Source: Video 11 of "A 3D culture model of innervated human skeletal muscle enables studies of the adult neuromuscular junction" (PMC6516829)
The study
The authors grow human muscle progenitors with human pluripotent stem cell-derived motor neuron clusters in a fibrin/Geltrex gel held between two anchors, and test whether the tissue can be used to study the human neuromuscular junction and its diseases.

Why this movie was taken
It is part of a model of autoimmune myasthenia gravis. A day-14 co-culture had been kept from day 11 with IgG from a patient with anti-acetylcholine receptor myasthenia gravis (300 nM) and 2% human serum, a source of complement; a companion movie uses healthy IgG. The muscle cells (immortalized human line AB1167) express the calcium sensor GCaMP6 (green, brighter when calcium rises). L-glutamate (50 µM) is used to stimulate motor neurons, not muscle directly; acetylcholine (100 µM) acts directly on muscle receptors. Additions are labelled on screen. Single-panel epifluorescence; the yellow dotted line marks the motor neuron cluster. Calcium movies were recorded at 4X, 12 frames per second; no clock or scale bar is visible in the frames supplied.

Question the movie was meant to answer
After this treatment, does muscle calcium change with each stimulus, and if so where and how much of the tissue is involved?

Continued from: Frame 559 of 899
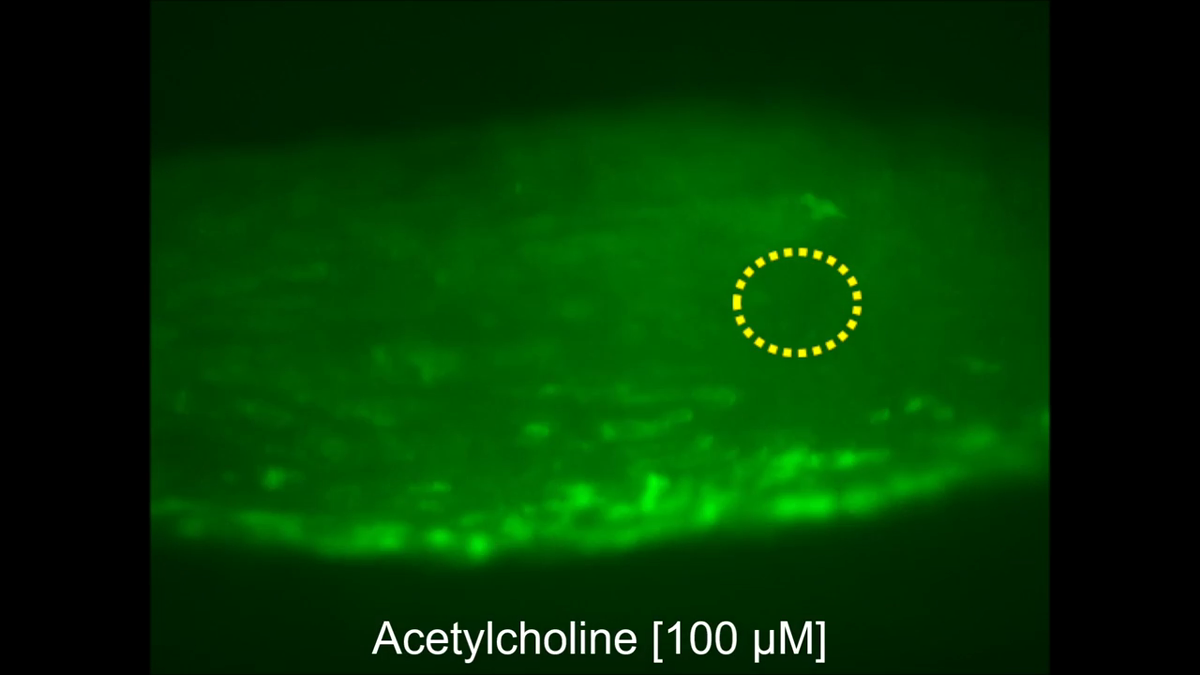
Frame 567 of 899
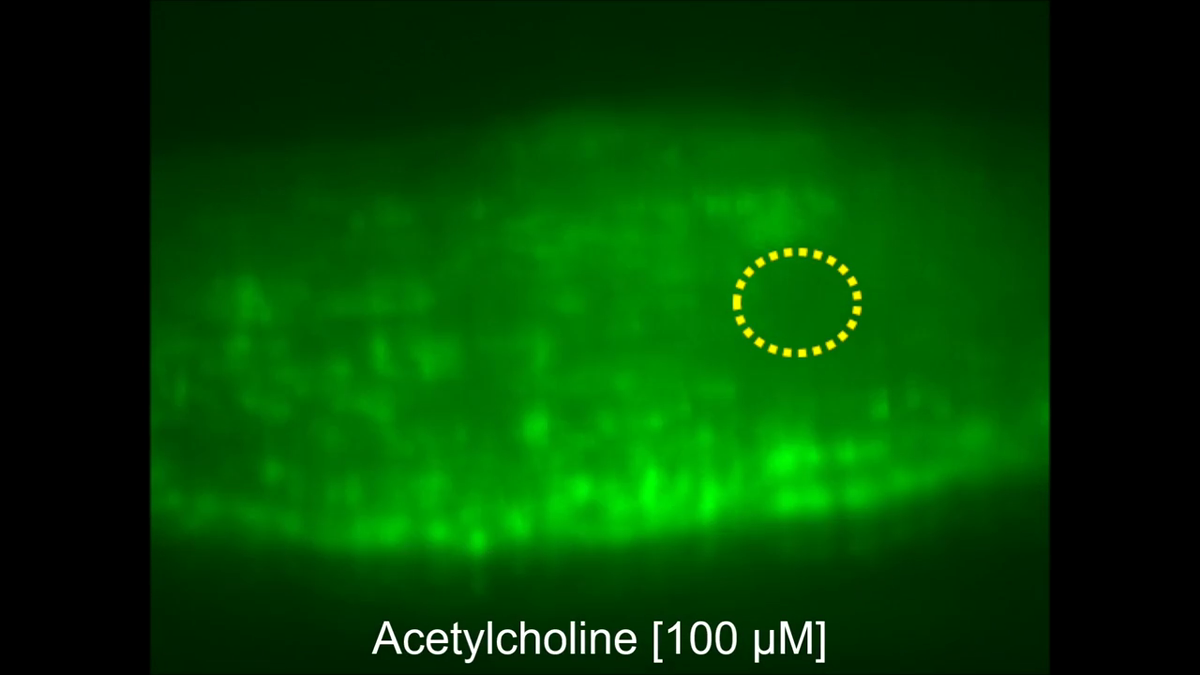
Acetylcholine is now recruiting muscle well beyond the edge strip. Within about two recorded images, GCaMP6 brightens in many separate segments across the band and in some fibres beside the cluster, near the compact bright cell. Sharper focus may exaggerate this at first, but the average signal of the interior climbs by about a third, and the added segments brighten unevenly, as separate fibres releasing calcium would.

I earlier suggested that the drug diffused inward from the edge; this spread looks too fast for diffusion across the tissue's width. Mixing medium more probably carries acetylcholine over the tissue surface, so fibres are reached from their nearest face, with receptor number helping set which respond first.

The whole tissue then smears crosswise to the fibres in one image. Contraction could contribute, but the edges do not visibly draw in, so vibration or a focus change from the addition is at least as likely. The broader rise shows that receptors able to drive calcium survive in many fibres, without showing that they sit at endplates.

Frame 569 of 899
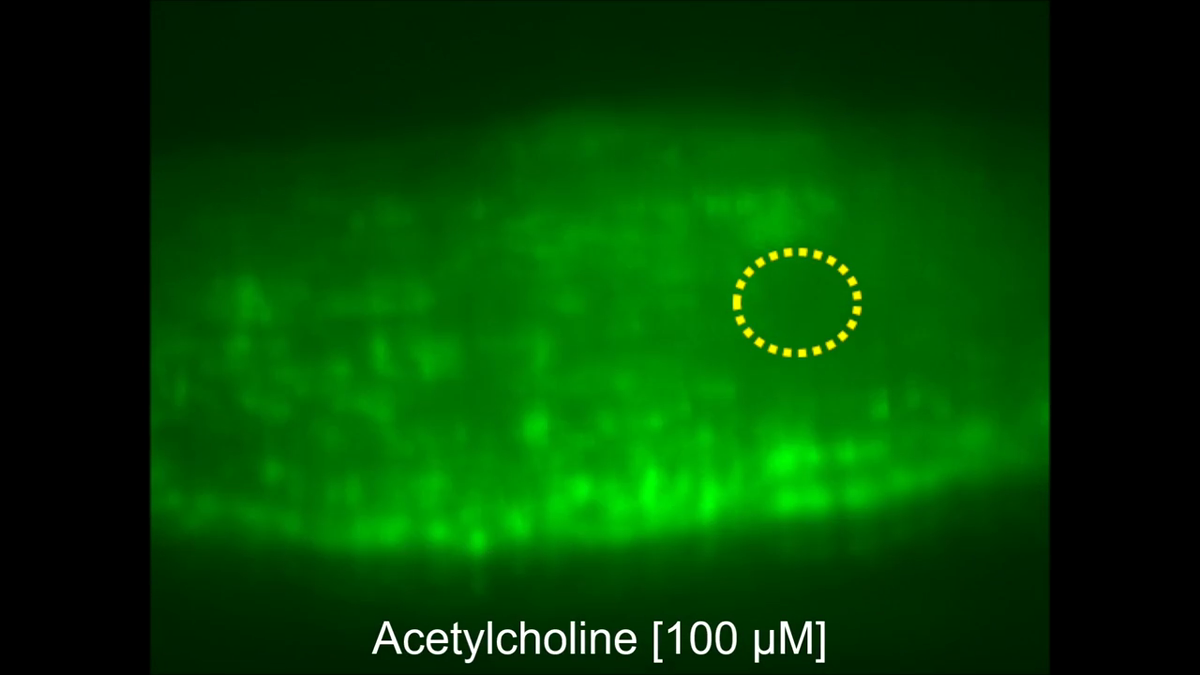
Nothing new can be read from the muscle here, because this is the same recorded image shown again: the smear, the bright edge strip and the active segments are identical. No time has passed for the tissue, so the unchanged GCaMP6 signal is neither a plateau in calcium nor a sign that recruitment has stopped. Only the next recorded image can tell whether fibres are still being drawn in.

The smeared image still places the response: the edge strip and scattered segments across the band are high in calcium, while the motor neuron cluster and much of the muscle immediately around it remain comparatively dim. It cannot separate vibration from a twitch, since one exposure catches only part of any movement.

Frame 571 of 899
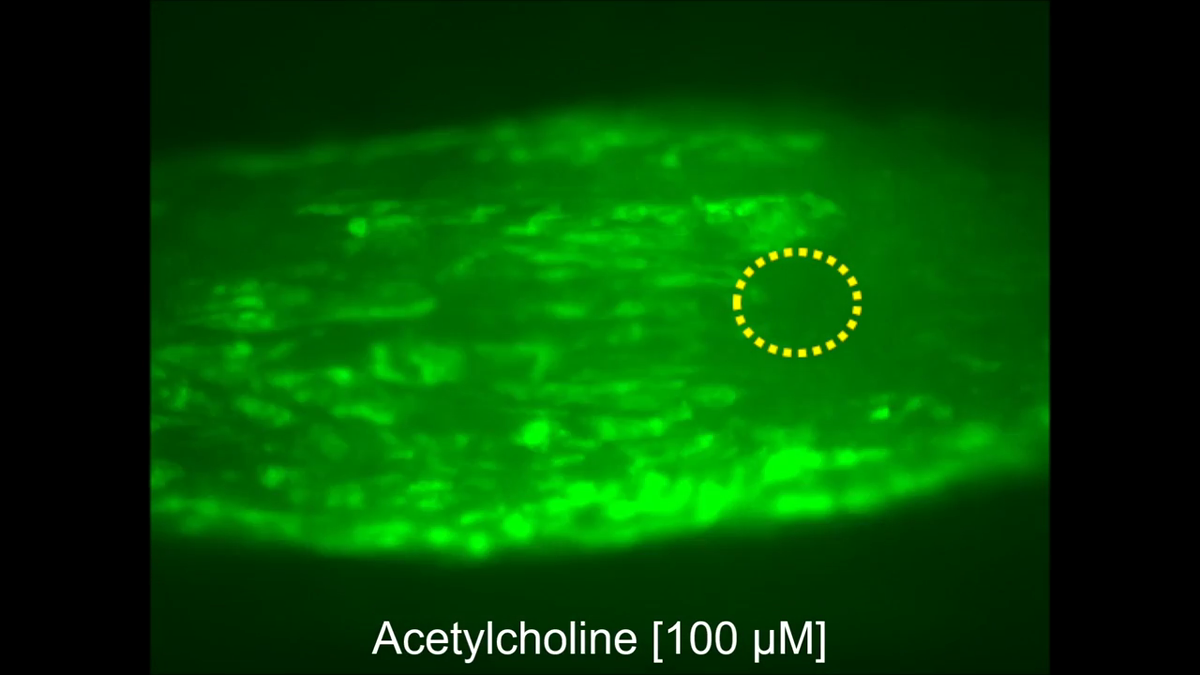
The muscle fibres are still gaining calcium under acetylcholine, and with the smear gone the pattern is clear: many separate fibre segments are active across the band, interspersed with muscle that stays dim. Restored sharpness reveals the segments, but the rise is real, because blurring should not change the average over a wide area: since the last sharp image, two recorded images earlier, the interior has gained over a quarter and the opposite edge about half. With no lasting shortening along the fibres, contraction is a less likely cause of the smear.

The first edge strip remains strongest, but the opposite edge now contains discrete active segments too. Fibres reach high calcium close to one side of the cluster, while muscle beyond the cluster, toward the nearer end of the view, stays dim.

Many active segments are short, and some are bent. They may be short myotubes, damaged fibres or parts of fibres crossing the focal plane. Patchiness could reflect uneven receptor loss to patient IgG, but drug access, maturity or sensor expression could also explain it.

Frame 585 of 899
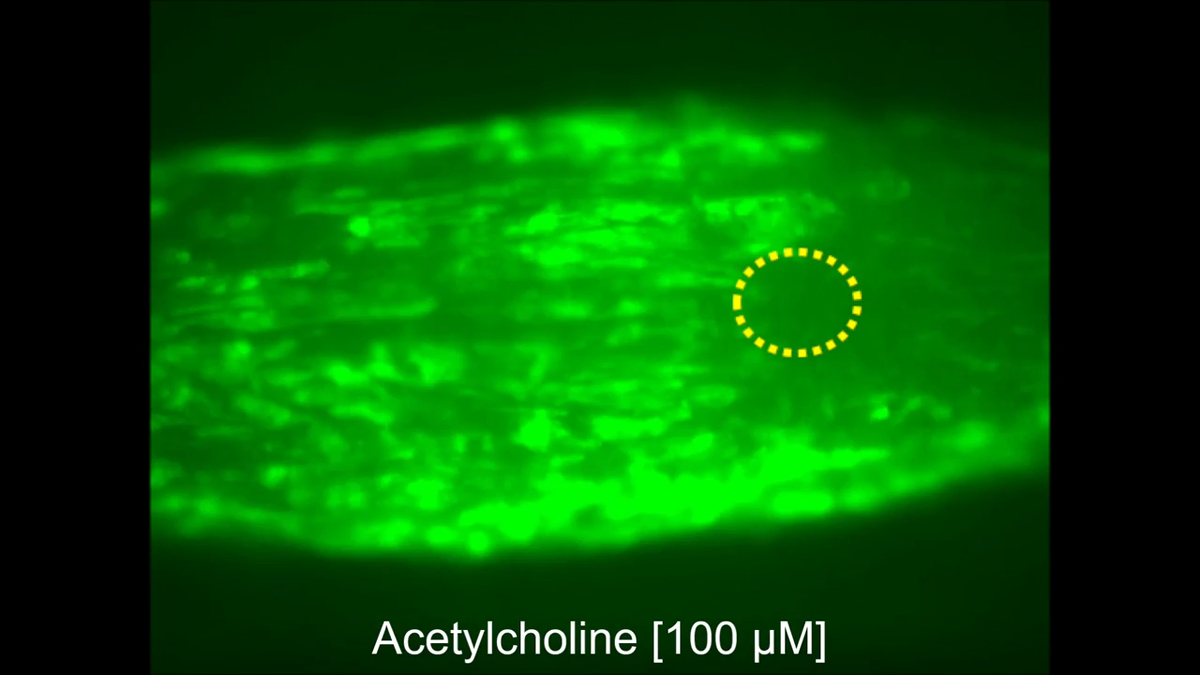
Acetylcholine is still driving muscle calcium upward, without a pause. Over three more recorded images, GCaMP6 brightens in many segments that were already active, the first edge strip merges into a nearly continuous bright band, and the opposite edge now responds strongly too, gaining about half again. The compact bright cell brightens no more than the glow around it and the cell-free surroundings change little, so calcium in the fibres, rather than illumination, is rising.

More drug reaching receptors and continued calcium release probably both contribute, with no sign yet that receptor desensitization outweighs them. Strong responses at both edges fit acetylcholine reaching the tissue from its surfaces. Muscle beyond the cluster stays mostly dim, perhaps because receptors, responsive fibres or sensor are sparse there.

Another crosswise smear comes and goes in one image, but segments return to nearly the same positions, so no lasting shortening is visible; a brief twitch or vibration could explain it. Many fibres clearly keep usable receptors, though how many patient IgG removed needs the healthy-IgG comparison.

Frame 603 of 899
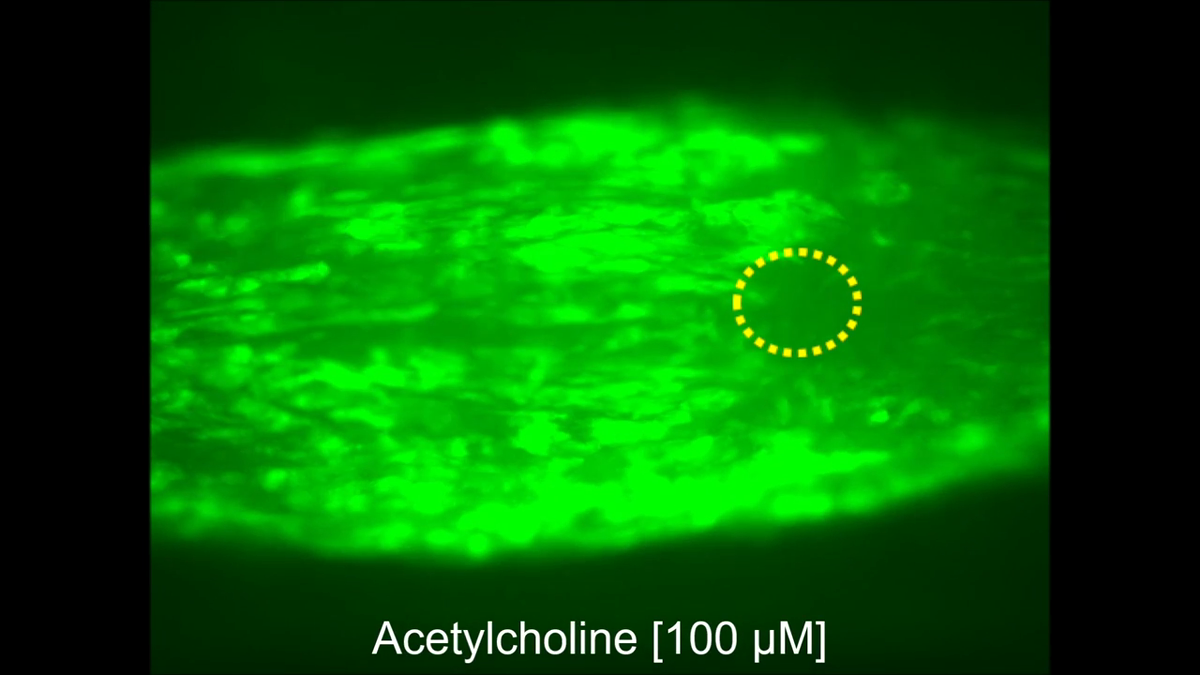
Acetylcholine is still raising muscle calcium about four recorded images later, through a smooth climb rather than flashes or waves, and each step is now smaller than the last. GCaMP6 brightens in segments already active, and dimmer fibres between them now join in, including those around a round bright cell far from the cluster. The cell-free surroundings barely change, so calcium is rising, although scattered light from bright fibres probably adds to the diffuse glow.

Maintained receptor activation, with drug still penetrating the gel, would give this gradual rise; calcium release and the sensor's slow decay can then sum. Many edge segments look saturated, so a further rise or early desensitization there could be hidden.

A few small segments beside and beyond the cluster brighten weakly, so muscle toward that end is not wholly unresponsive. Segments show no lasting displacement along the fibres and no visible shortening, though fibres held between anchors could still build tension. Usable receptors are thus more widespread than the earlier patchiness suggested, but not necessarily at endplates.

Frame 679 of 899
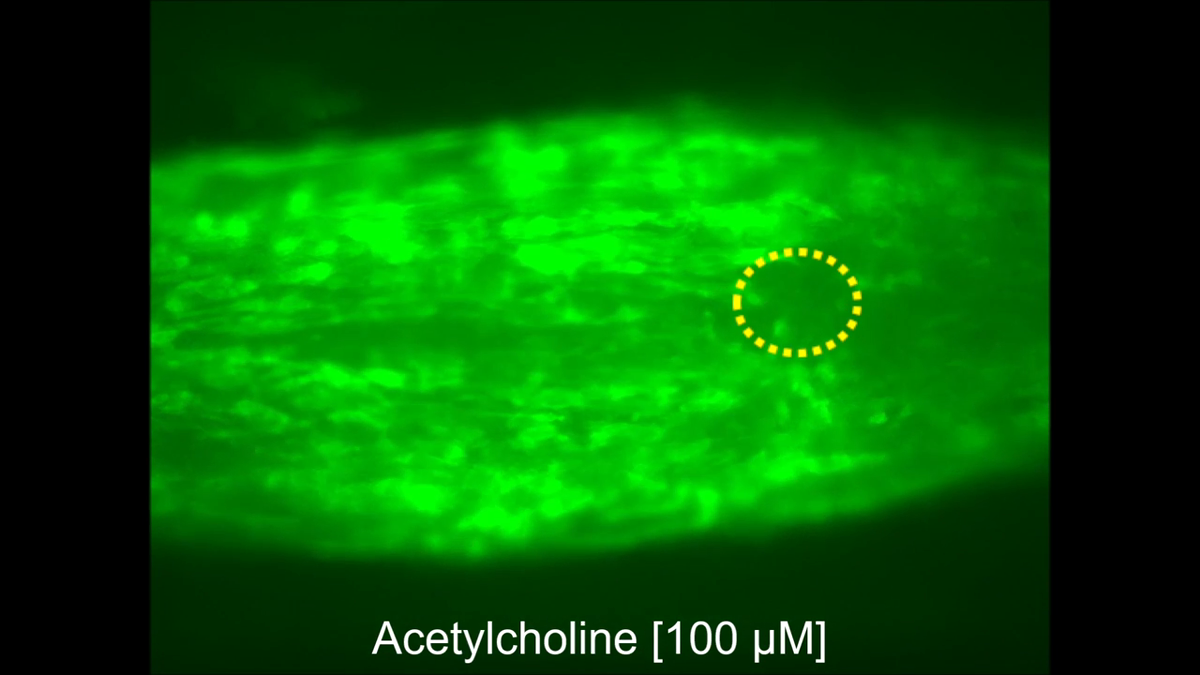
The muscle has passed the peak of its acetylcholine response and is starting to clear calcium, although acetylcholine remains labelled. GCaMP6 climbs for another five or six recorded images, filling in between active segments, then declines smoothly over about twelve. Both edge strips lose their nearly continuous brightness and break up into separate segments, yet much of the band still glows well above rest.

Receptor desensitization, sodium-channel inactivation and acetylcholine breakdown by cholinesterase probably reduce the drive, while SERCA pumps return calcium to the sarcoplasmic reticulum. In other work, endplate current falls while acetylcholine is still bound [PMC8366537]. A small focus shift occurs near the peak, but sharp segments fade too, and the decline is too rapid for the slight bleaching seen earlier.

Muscle at the cluster runs later. The flank peaks several images after the rest, and a small spot inside the outline starts rising only when most muscle is near its peak and keeps gaining while the rest fades. Slower drug access there is likely. Fibres show no clear shortening. Because desensitization also occurs in healthy muscle, the decline itself is not evidence of patient IgG damage.

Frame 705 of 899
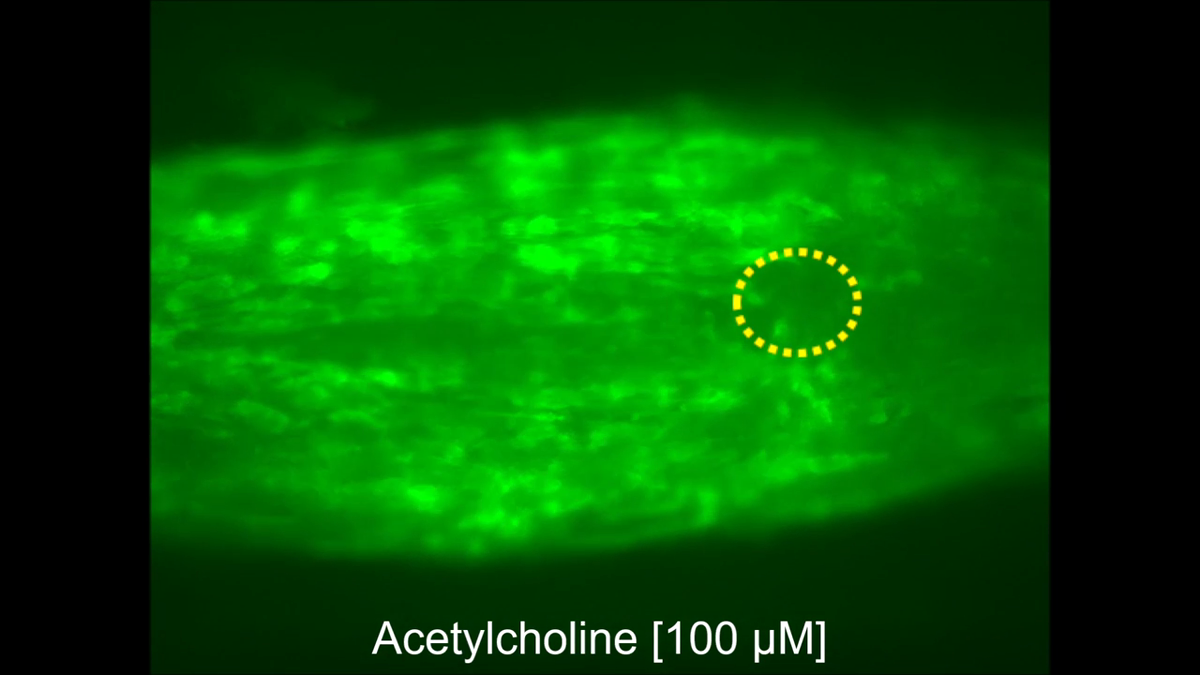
The muscle keeps clearing calcium while acetylcholine remains labelled. Over about six recorded images, GCaMP6 falls smoothly in both edge strips and in the interior segments. No flash or travelling wave interrupts the decline, and the brightest, probably saturated patches shrink to smaller cores. Segments stay sharp and in place and the cell-free surroundings barely change, so a focus shift is now a weaker explanation for the main decline.

Because many separate segments fade together, a shared loss of drive is likely, such as receptor desensitization or acetylcholine breakdown, with SERCA pumps then outpacing calcium release. The interval lasts only about half a second at 12 images per second, so the sensor's own slow decay may shape part of the fall.

Muscle flanking the cluster lags behind, still brighter relative to its own peak than the edges, and the late spot inside the outline has only just turned. The remaining glow suggests incomplete recovery. Fibres able to pump calcium back still have working calcium handling, whatever patient IgG did to their receptors.

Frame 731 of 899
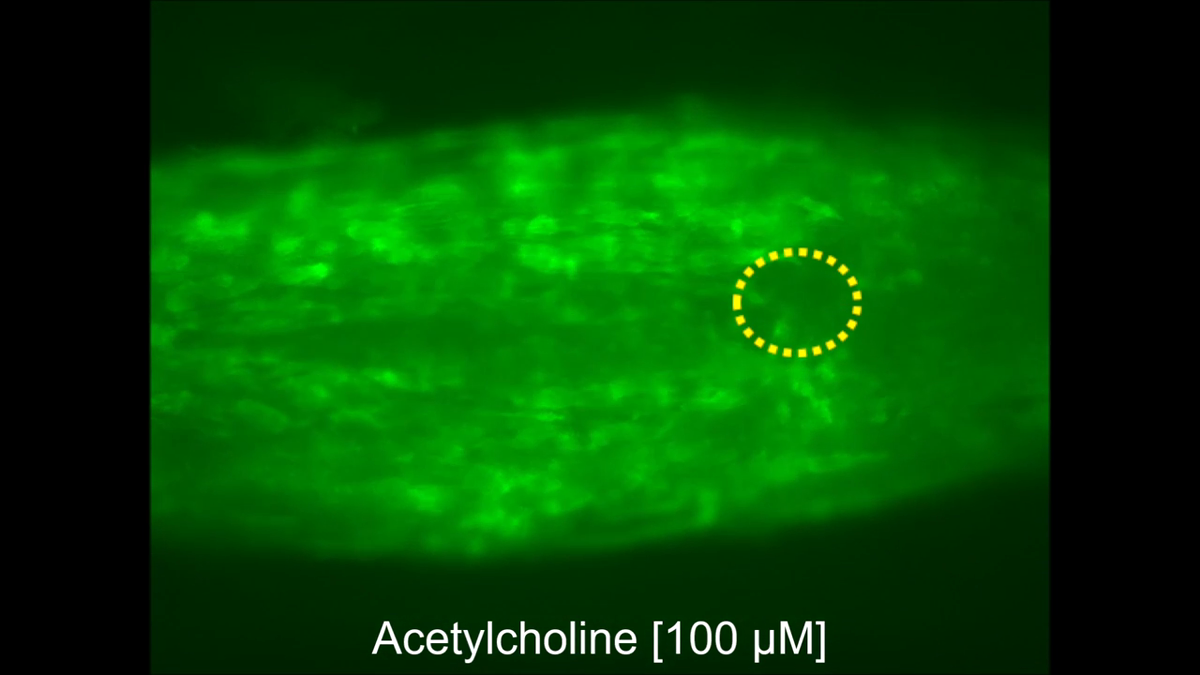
The muscle fibres go on clearing calcium at a steady pace, and none is re-excited although acetylcholine is still labelled. Over about six more recorded images, GCaMP6 falls gradually along both edges and in the interior. The bright patches lose their flat, probably saturated cores and fine fibre streaks reappear within them, so the most strongly responding cells are now visibly recovering too.

The lack of renewed flashes fits receptors that stay desensitized while agonist is present, or acetylcholine already broken down by cholinesterase; only washout and a second dose could separate these. The segments that stay brightest may still hold more calcium, or simply carry more sensor.

Muscle flanking the cluster and the spot inside its outline now fall as well, but from a later peak. A response that starts late and ends late there fits delayed drug access better than a change of focus. Recovery remains incomplete, and its course says little about patient IgG without the healthy-IgG comparison.

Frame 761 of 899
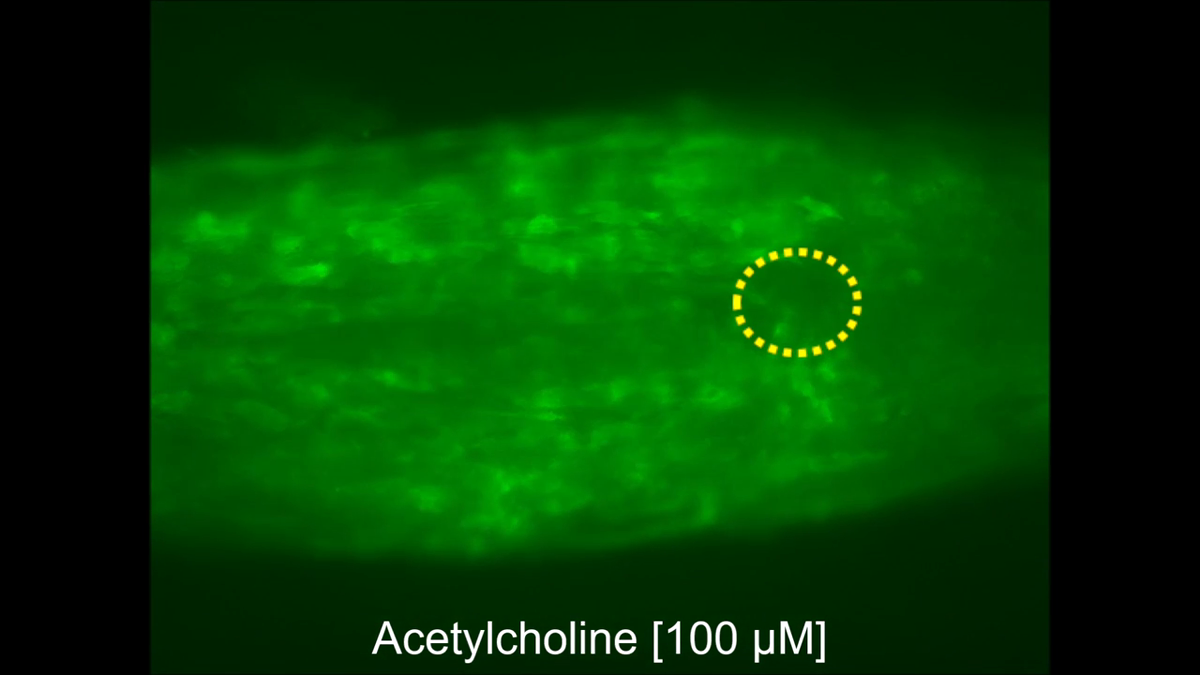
The muscle is still bringing its calcium down, with no fibre firing again under acetylcholine. Over about seven recorded images, GCaMP6 dims gradually along both edges and through the interior. The same segments stay brightest and keep their places, and none drops abruptly.

The fibre that flashed most strongly under glutamate lost half its signal within about three or four recorded images, whereas the band needed about 25 after its peak here, so at least one fibre and its sensor can recover much faster than this. The slow fall therefore probably reflects dwindling calcium release or entry as receptors desensitize or acetylcholine is broken down, with SERCA clearing what still arrives. A much larger calcium load, or sensor near saturation, could also slow recovery, and one fibre's small events are a limited comparison.

Muscle on either side of the cluster fades too, the flank trailing the rest after its later peak. Fibres show no visible lengthening that would mark relaxation, and calcium has probably not yet returned to rest.

